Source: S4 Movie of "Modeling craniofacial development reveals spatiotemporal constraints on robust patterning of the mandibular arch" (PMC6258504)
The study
The authors combine gene expression measurements and live imaging of zebrafish embryos with a computational model, to study how the mandibular (first pharyngeal) arch, which forms the upper and lower jaw skeleton, is patterned along its dorso-ventral axis while it grows.

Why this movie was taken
It follows the reporter of one dorso-ventral patterning gene in the living embryo, for comparison with the model. Double-transgenic hand2:eGFP;sox10:lyn-tdTomato embryo, no treatment described, mounted laterally in agarose at 28.5°C. Green: hand2:eGFP, reporting hand2 expression; it also labels a population of non-arch cells that overlaps the arch in projection. Red: sox10:lyn-tdTomato, marking all neural crest-derived cells, including arch cells. Single panel, maximum projections of confocal stacks. Anterior is left; arches 1 and 2 are in the centre; yolk autofluorescence is visible at lower right. Printed clock 19 to 35 hours post-fertilisation (hpf), 17 frames, so about 1 h apart. Scale bar 50 µm.

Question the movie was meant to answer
When and where does the hand2 reporter appear in the neural crest cells of the arches, and how do the arches change shape over this period?

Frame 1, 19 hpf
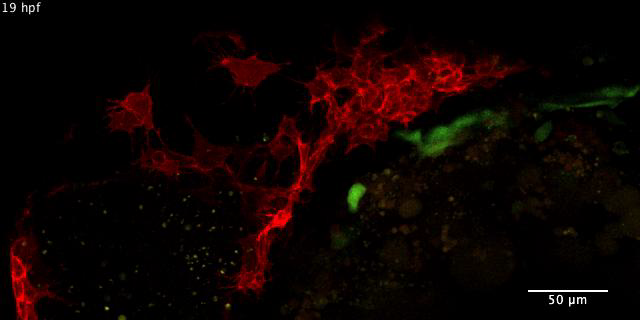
The cells being filmed are cranial neural crest, which migrate from the dorsal neural tube and fill the pharyngeal arches, where they will build the jaw skeleton. sox10:lyn-tdTomato labels their membranes. From other work, Bmp and Endothelin-1 signals from surrounding tissues give ventral crest its identity and are both needed for hand2 at the ventral arch border, while Jagged-Notch signalling supports dorsal identity (PMC4825933). The movie asks when and where hand2:eGFP appears in this crest while the arches grow. Because eGFP must be made and mature, and then persists, the reporter should lag behind hand2 onset and outlast its shutdown.

At 19 hpf the crest is still assembling. Its cells form one loose, protrusive mesh behind the eye, which by position is probably mostly arch 1 crest; no separate arch 2 mass is visible. A narrow strand extends ventrally from it, probably along the back of the eye, and scattered stellate cells with long processes lie further anterior, consistent with migratory crest.

I see no convincing eGFP in the crest. The reporter is on in an elongated band and isolated cells beside the yolk, separate from the tdTomato-positive cells. These are probably lateral plate mesoderm, where hand2:EGFP marks a population already spreading over the yolk at about this stage (PMC8967825). So the arch crest shows no detectable ventral hand2 domain yet.

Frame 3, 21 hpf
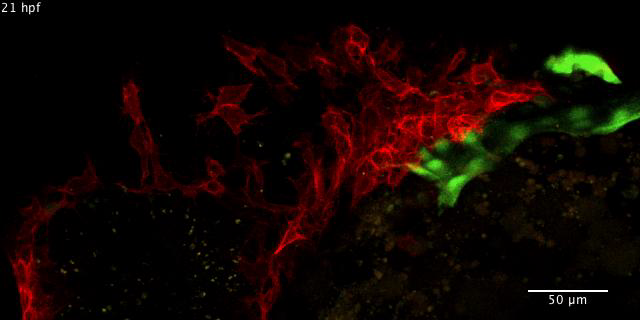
The crest is packing ventrally into the arch region, while the hand2-expressing population beside it grows brighter and meets its ventral edge. At 19 hpf a dark gap separated the two. By 21 hpf the crest mass is broader and reaches further toward the yolk, and several distinct eGFP-positive cells sit against it. Active migration probably drives much of this, together with tissue movement as the head grows. Crest around the eye also rearranges, with elongated cells in the strand behind it and along its dorsal margin. The arch crest is still a single mass, with no separate arch 2 visible.

A few spots of eGFP and tdTomato overlap appear where the populations touch. Because these are projections, and the eGFP cells remain continuous with the band beside the yolk, I read most of them as non-crest mesoderm, though a first few hand2-positive crest cells cannot be excluded. Most arch crest remains eGFP-negative.

A separate eGFP-positive group appears behind the crest at 20 hpf and is the brightest in the scene by 21 hpf. It shows almost no tdTomato yet, so it is probably not crest, although its identity is uncertain and it may have moved into view rather than switched on there.

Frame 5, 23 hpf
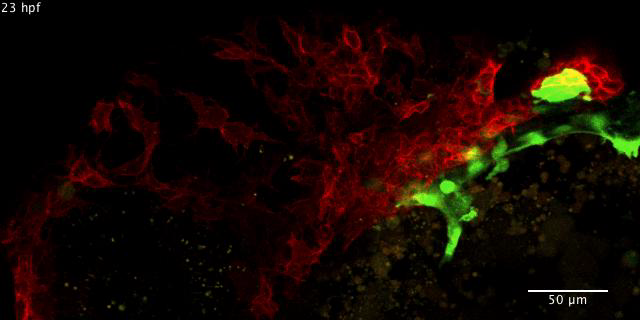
Arch 2 crest now becomes visible behind arch 1, and the two arches begin to separate. At 22 hpf a few tdTomato-positive cells lie at the posterior side of the very bright eGFP group. By 23 hpf they form a compact mass over its dorsal and posterior sides, having arrived or switched on the reporter. A dark gap remains between this mass and the posterior edge of the front crest. Its position fits the first pharyngeal pouch, which in other work already separates arches 1 and 2 at 24 hpf (PMC3691169). The bright group was on before tdTomato appeared around it, so it is probably a non-crest population at the arch 2 site.

The first plausible hand2-positive crest cells appear along the ventral edge of arch 1, though most crest remains eGFP-negative. A compact spot of eGFP and tdTomato overlap lies at the crest margin, and fainter eGFP shows slightly inside it. This is where ventral Bmp and Endothelin-1 signals would be expected to act first, but mesoderm lying over or under the crest in projection could give the same overlap.

The hand2-positive population beside the yolk, still probably mesoderm, is remodelling. Its broad band thins into a strip of spaced cells, its anterior end sends a narrow extension over the yolk, and a rounded cell and irregular cells appear nearby, consistent with motile cells. Dorsal and periocular crest has become more extensive.

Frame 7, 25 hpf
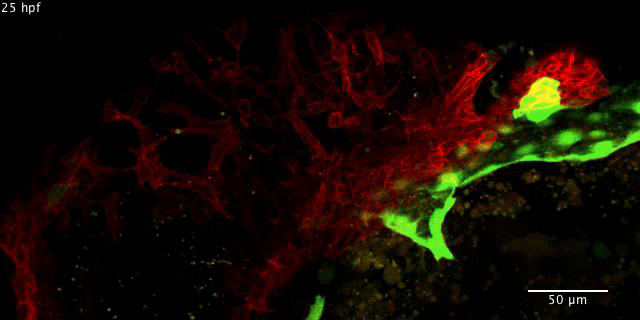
Arches 1 and 2 are now distinct crest masses on either side of a clear cleft, the presumed first pouch. Arch 2 crest packs densely and has grown from about 1,050 to 1,650 µm² in projection since 23 hpf. Elongated crest cells line up in a tight bundle along the front wall of the cleft, forming the posterior edge of arch 1. Ventral to the cleft, tdTomato-positive cells join the two arches. The bright eGFP group, still unidentified, sits against the ventral side of arch 2, and crest membranes overlap only its dorsal part.

Some ventral arch 1 crest may now be switching on hand2. Where the previous frame had one compact overlap spot, a broken row of dim, rounded eGFP-positive cells lies within or against the ventral tdTomato mesh, while more dorsal crest stays negative. This fits local induction by ventral signals, and the dimness fits recent onset and eGFP lag, but out-of-focus mesoderm could explain it too.

The probable mesoderm reorganises quickly. By 24 hpf its spaced cells have joined into a thin, continuous layer along the yolk, with rounder, dimmer cells above it. Its anterior end becomes a branched strand, and a separate eGFP-positive patch appears further forward over the yolk, suggesting spreading or migration.

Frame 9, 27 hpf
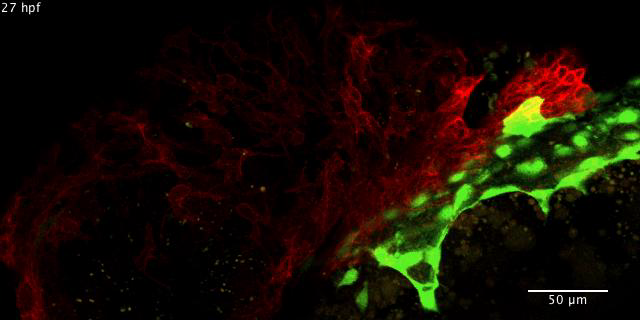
The hand2-positive row along the ventral edge of arch 1 strengthens and becomes more continuous. At 25 hpf the cells there were few and dim. By 27 hpf a row of bright, rounded or elongated cells runs along the border, with dimmer ones reaching its anterior end, while dorsal crest stays negative. Rising eGFP fits continued hand2 transcription and reporter accumulation. However, most of these cells now lie at or just outside the tdTomato mesh, with less overlap than before. This weakens the idea that the row was crest at 25 hpf: some of it, including the bright cell that by 26 hpf joined the strand over the yolk, is probably mesoderm.

A better candidate for hand2 in crest appears in arch 2. At 26 hpf dim eGFP shows within the tdTomato mesh at its posteroventral corner, and by 27 hpf this patch is larger, at the margin nearest the ventral signals.

The probable mesoderm keeps spreading: its anterior branches broaden, close around a gap and extend further over the yolk, while a new spike forms more posteriorly and separate cells lie ahead, suggesting protrusive migration.

Periocular crest loses its large openings and becomes a finer network, probably as cells disperse around the eye. The cleft between arches 1 and 2 persists, and arch 2 reaches roughly 1,900 µm² in projection.

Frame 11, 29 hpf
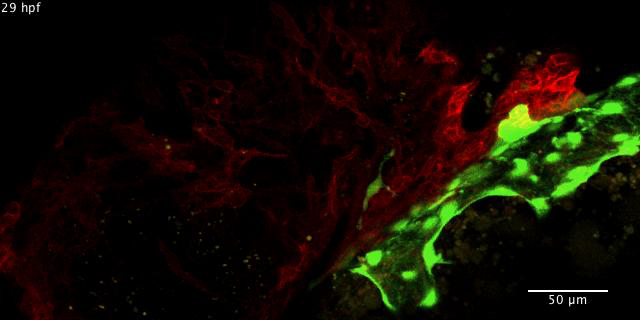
Arch 2 crest is building a hand2 domain at its ventral margin. The dim eGFP at its posteroventral corner spreads anteriorly along the margin, from about 25 µm at 28 hpf to 36 µm at 29 hpf, and brightens inside the tdTomato mesh, while more dorsal arch 2 stays negative. This smooth, gradual growth along one crest edge fits local induction by ventral signals, although mesoderm at another depth could contribute.

Arch 1 is less clear. Most bright cells at its border lie outside the tdTomato mesh, so the row seen at 25 hpf was probably largely mesoderm. A few thin, elongated cells there carry both signals. A smooth, dim eGFP strip also appears along its posteroventral edge at 28 hpf and brightens by 29 hpf, but it carries little tdTomato.

One dim eGFP-positive cell appears at the anteroventral crest margin at 28 hpf. By 29 hpf a similar cell lies about 25 µm further dorsally, stretched between long, thin processes. If it is the same cell, it is probably migrating rather than switching on hand2 in place. It could be motile crest or an invading mesodermal cell.

Over the yolk, the anterior branches open into a wider, dimly eGFP-positive sheet with bright edges, rounded cells and new spikes, consistent with protrusive spreading. Periocular crest looks fainter, but tdTomato is dimming across the head, so this need not mean cell loss. The cleft between arches 1 and 2 stays open.

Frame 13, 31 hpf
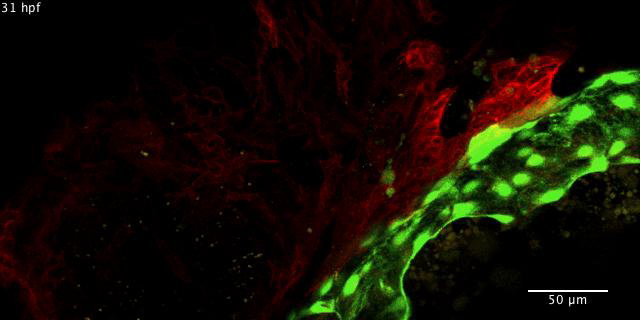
The hand2-positive tissue over the yolk is flattening into a continuous sheet. By 31 hpf its branches have merged and its edge is smoother, with evenly spaced bright cell bodies set in a thin, dim layer. Eye-shaped bright spots in a faint layer fit thin squamous cells whose eGFP is thickest around the nucleus. In other work, hand2:EGFP mesoderm spreads over the yolk as a single-cell layer and forms mesothelium, including pericardium (PMC8967825), so pericardial mesoderm is the likeliest identity.

The best evidence for hand2 in crest remains in arch 2. The smooth eGFP zone now follows about 40 µm of its ventral margin, and its centre is nearly three times brighter than at 28 hpf, while its width stays near 10 µm, perhaps one or two cell rows. This fits short-range ventral induction, although out-of-focus mesoderm could mimic it. Beside it, the very bright group loses its dorsal lobe and elongates along the border.

The smooth strip along arch 1's posteroventral edge also brightens. It carries little tdTomato, so it is only a candidate arch 1 domain.

The stretched, dim cell at the arch margin shortens by 30 hpf, then becomes beaded. It may be dying, or be a phagocyte, so it is weak evidence for hand2-positive crest. The cleft still separates arches 1 and 2, and a second dark space now borders arch 2 posteriorly.

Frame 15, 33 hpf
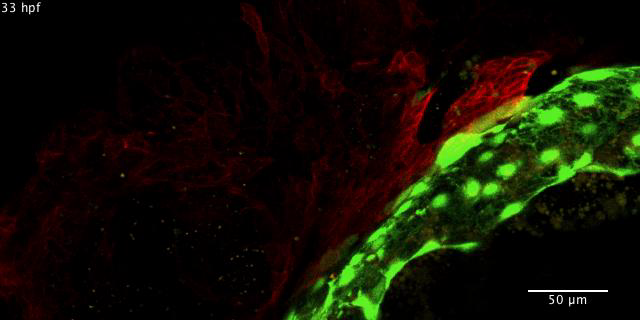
Crest at the ventral edge of arch 2 is consolidating a hand2 domain. The smooth eGFP zone there hardly lengthens, but it brightens, especially posteriorly, and gains a sharper dorsal border against eGFP-negative crest. It has followed the same crest margin for several hours, which favours expression in crest over chance overlap, and fits a ventral signal acting over short range.

A possible matching domain forms in arch 1. The strip along its posteroventral edge is now bright, and faint, elongated eGFP profiles appear by 32 hpf within the tdTomato mesh further anteroventrally, becoming clearer at 33 hpf. The posterior strip still carries little tdTomato, so it could be mesoderm pressed against the crest.

The dark cleft between arches 1 and 2 lengthens into a slit, as expected of the first pharyngeal pouch elongating between them, while arch 2 crest cells align in parallel. The second dark space behind arch 2 also widens.

The dim, beaded cell leaves its place by 32 hpf, and a similar cell appears progressively more dorsally, at roughly 30 µm/h. If it is the same cell, a motile phagocyte fits better than my dying-cell suggestion. The sheet over the yolk keeps its spaced cell bodies, while its anterior end becomes denser.

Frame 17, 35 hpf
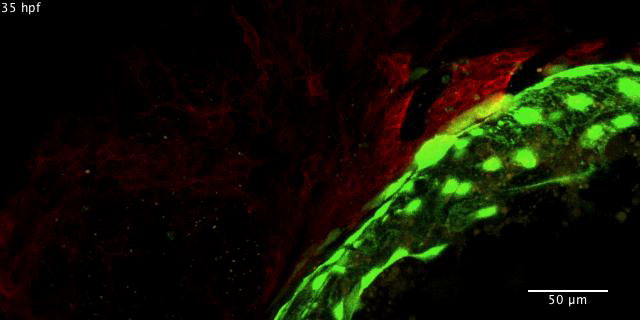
Ventral crest of arch 2 now holds a compact hand2 domain. Its eGFP brightens each hour, most strongly posteriorly, and a thin dark seam separates it from the sheet over the yolk, while the crest just dorsal stays negative. The zone intensifies without advancing dorsally, which fits sustained transcription plus stable eGFP within a ventral signalling range, possibly limited dorsally by Jagged-Notch.

The proposed arch 1 domain persists but stays less certain. Its anteroventral part resolves into slender eGFP profiles lined up along the margin, the brightest of them strengthening. The brighter posterior strip also draws out along the arch edge, with a thin dark seam on its sheet side. Together they trace the ventral margin of arch 1, as expected of a ventral hand2 domain in a narrowing arch. Overlap with tdTomato is weak, so this remains probable rather than shown.

Crest behind arch 2, only faint at 33 hpf, becomes clear by 35 hpf across the second dark cleft. This supports reading the clefts as pouches, with the new crest probably belonging to arch 3.

The presumed phagocyte reaches the dorsal end of the first cleft, more slowly than before. In the sheet, a yolk-side margin thins to a filament and the cell bodies stay spaced, consistent with continued flattening.

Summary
Cranial neural crest fills the pharyngeal arches and builds the jaw skeleton. From other work, Bmp and Endothelin-1 signals are needed for hand2 at the ventral arch border, while Jagged-Notch supports dorsal identity (PMC4825933).

At 19 hpf the arch crest is one loose, protrusive mesh without detectable hand2:eGFP. The reporter is on in separate cells beside the yolk, probably mesoderm. By 21 hpf the crest packs ventrally and meets this population. At 22–23 hpf arch 2 crest appears behind arch 1, across a dark cleft that is probably the first pouch. Overlap spots line ventral arch 1 at 23–25 hpf, but by 27–29 hpf most bright cells there lie outside the tdTomato mesh.

From 26–27 hpf a smooth eGFP zone appears at the posteroventral corner of arch 2. It extends along about 40 µm of the ventral margin by 31 hpf, then brightens to 35 hpf without advancing dorsally, fitting sustained expression plus stable eGFP. Meanwhile the yolk-side cells spread and merge into a thin sheet.

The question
The clearest hand2 domain in crest lies at the ventral margin of arch 2: first detectable at 26–27 hpf, clear by 29–31 hpf and strongest at 35 hpf, about 10 µm wide, with eGFP-negative crest dorsal to it. True onset may be earlier, because eGFP lags transcription. In arch 1, the arch of most interest, a smooth strip brightens along the posteroventral edge from 28 hpf, and dim profiles appear anteroventrally from 32 hpf. Together they trace the expected ventral margin, but the strip carries little tdTomato and non-crest cells overlie the border, so this domain is probable, not shown.

The arches change from an open mesh (19 hpf) to two separate masses (22–25 hpf). Arch 2 roughly doubles in projected area from 23 to 27 hpf, then stays near 2,000 µm² while its cells align and the first cleft lengthens. Arch 3 crest appears at 33–35 hpf. Arch numbers are inferred from position and order, and projections do not measure volume. Crest farther forward fades, but tdTomato dims across the head.

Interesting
1. A very bright eGFP group appears at 20–21 hpf, before tdTomato surrounds it at 22–23 hpf, then elongates and ends beneath the first cleft. Its early lack of tdTomato argues against crest; arch mesoderm or pouch endoderm are possible. I am confident of the order and the repositioning, but not of its identity. Single optical sections, lineage tracing and mesoderm or endoderm markers would test this.

2. The yolk-side population changes from spiky branches to a sheet with spaced cell bodies. This suggests protrusive spreading, then squamous flattening. In other work hand2:EGFP mesoderm spreads over the yolk, contributes to the pericardium, and fails to form intact mesothelium in hand2 mutants (PMC8967825). I am fairly confident of the spreading. Membrane and nuclear labels, tracking and local Rac inhibition would test the mechanism.

3. A dim, beaded cell seems to travel dorsally through the arch, reaching the cleft's dorsal end by 34–35 hpf. It may be a macrophage carrying autofluorescent or engulfed eGFP-positive debris. Its continuity at hourly intervals is uncertain. Imaging every few minutes with an mpeg1 reporter, plus macrophage depletion, would test this.

